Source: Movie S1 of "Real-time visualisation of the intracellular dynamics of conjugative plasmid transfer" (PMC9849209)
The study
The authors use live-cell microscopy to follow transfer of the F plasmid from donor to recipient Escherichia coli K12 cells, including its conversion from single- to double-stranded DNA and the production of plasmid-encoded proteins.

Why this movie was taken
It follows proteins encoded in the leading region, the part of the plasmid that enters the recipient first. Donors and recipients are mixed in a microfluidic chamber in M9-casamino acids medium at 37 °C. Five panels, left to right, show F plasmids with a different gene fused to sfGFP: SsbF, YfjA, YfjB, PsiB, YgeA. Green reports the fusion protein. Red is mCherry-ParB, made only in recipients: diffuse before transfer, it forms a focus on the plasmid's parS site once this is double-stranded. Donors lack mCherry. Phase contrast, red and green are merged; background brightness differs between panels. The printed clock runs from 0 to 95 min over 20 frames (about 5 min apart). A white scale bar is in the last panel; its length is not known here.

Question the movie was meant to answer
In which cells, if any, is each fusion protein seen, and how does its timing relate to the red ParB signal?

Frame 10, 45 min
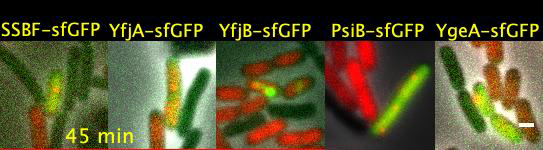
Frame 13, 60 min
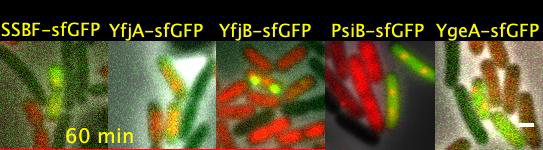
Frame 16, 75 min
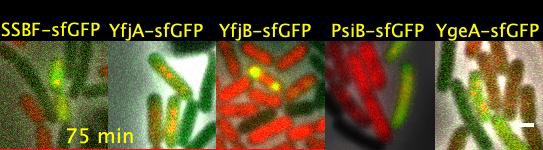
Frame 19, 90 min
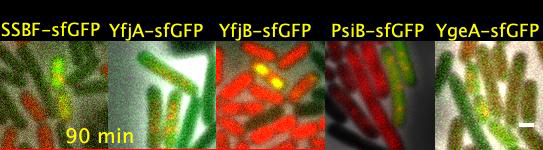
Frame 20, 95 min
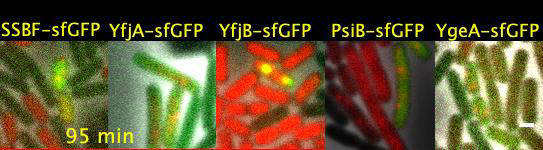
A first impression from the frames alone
SsbF gathers into one spot between two ParB foci and largely disperses within 5 minutes. Seen: SsbF is mostly diffuse at 65 min, concentrated into one spot at 70 min with little left elsewhere and ParB foci to either side, then mostly diffuse again at 75 min. Established: SsbF binds single-stranded DNA and single-strand-binding proteins can form foci at replication forks. Inference: it may gather on DNA during F replication, repair or onward transfer, or undergo reversible condensation. The near-complete gathering seems large for one small fork, which makes condensation worth considering.

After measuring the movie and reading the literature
Plasmid SSB gathers briefly as plasmids double
In a bacterium that has just received the F plasmid, most of the plasmid's own single-strand DNA-binding protein gathers into one spot between plasmid copies in one frame and is spread out again five minutes later; the source paper already shows this same cell and links such spots to plasmid duplication.

First, what is missing: no movie here has a host Ssb, replisome or DNA-entry marker, or a DNA-binding mutant. The event is seen; its cause is untested.

SsbF is a single-strand DNA-binding protein encoded by the F plasmid. In the SsbF panel, one transconjugant divides at about 60 min. The upper daughter keeps the ParB-marked plasmid; the lower shows no clear ParB focus. In the upper daughter SsbF is mostly diffuse at 65 min, collected in one spot at 70 min, and diffuse again at 75 min. Median signal goes 96, 49, 106. The spot is clipped in this file.

Movie S3 shows the same cell, offset by 35 min, with a separate, almost unclipped green channel. Total SsbF is nearly conserved (10430, 11999, 12408) while the median falls from 37 to 17 and returns to 41. Cytoplasm away from the spot is depleted by roughly three quarters. Existing protein moves into a spot and back out. The sister stays diffuse.

Spots occur in 3 of 3 SsbF transconjugants followed, but strong emptying is measured in only 1 of 3. The lower-right S3 cell has a one-frame spot at 55 min with modest dimming (37.8 to 28.6), while its total and median rise. The central cell has several spots at 20-30 min, is diffuse at 35 min, and one daughter has bright spots again later. Near-complete gathering is therefore not general.

The likeliest cause is binding to single-stranded DNA during early duplication: in the main cell the spot lies between ParB foci in the frame where one becomes two. In the lower-right cell the increase from two to three foci brackets the spot, but the spot frame itself shows one merged focus. Concentration-driven condensation is unlikely, since the sister and the same cell at later, higher levels stay diffuse. DNA-nucleated condensation is not excluded.

A second incoming strand remains possible: the paper finds further ssDNA entry in 40% of transconjugants, with entry foci lasting about three minutes, and this cell duplicates unusually late.

The finding is already in the source paper. The Movie S3 caption states that SsbF foci form with ParB duplication; Fig. S7d shows diffuse, focus, diffuse, and Fig. S7e finds foci in 93% of cells at first duplication. What is left is the degree of depletion in one cell and the untested re-entry reading. Figs 1, 5, S3a, S4 and S5 were not viewed as pictures.

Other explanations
(1) A second incoming single-stranded plasmid takes up the pool (about 20%). For: 40% of transconjugants receive further ssDNA after conversion (n = 286); entry foci last 2.9 min; donors lie against the flank of the main cell and near the lower-right cell's spot (2 of 2, by eye); late timing of the duplication. Against: the main spot is between two ParB foci near midcell, both already present in that frame, and exclusion proteins should be appearing by 30 min. Untested: needs an entry marker. (2) Condensation (about 10%). For: E. coli SSB forms dynamic condensates in vitro. Against concentration alone: the sister at a similar level (S3 median 28 against 37) stays diffuse and the same cell is diffuse at 41-43 later, 1 cell pair; ssDNA inhibits SSB condensation in vitro. DNA-nucleated condensation is not excluded. (3) Repair, SOS, onward transfer, or a mixture (about 10%): no marker. (4) Artefact (<1%): same event in two separately rendered movies, total conserved, sister unchanged.

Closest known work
Nearest: PMC9849209 (source, opened): same cell, same phenomenon, counted. Left as new: only the measured depletion (about three quarters, 1 of 3 cells) and the untested re-entry reading. PMC11947617 (opened at selected passages): E. coli SSB condensation in vitro, inhibited by ssDNA; not SsbF, not conjugation. Not opened, search openings only: PMC12143593, PMC6486552, PMC11018776, PMC8406263, PMC11137577; none of those openings describes transient gathering of SsbF.

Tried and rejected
Display scaling, focus, drift and splicing. Counting S3's left cell as a repeat: rejected, same event. Automatic matching of the movies gave weak correlations (best 0.66 for location); identity rests on matched pictures. Concentration-driven condensation: rejected by the sister and later frames. A low ParB threshold gave false edge peaks in cells without a focus, some as high as 45, so only strong foci were used. Automatic scale-bar measurement failed.

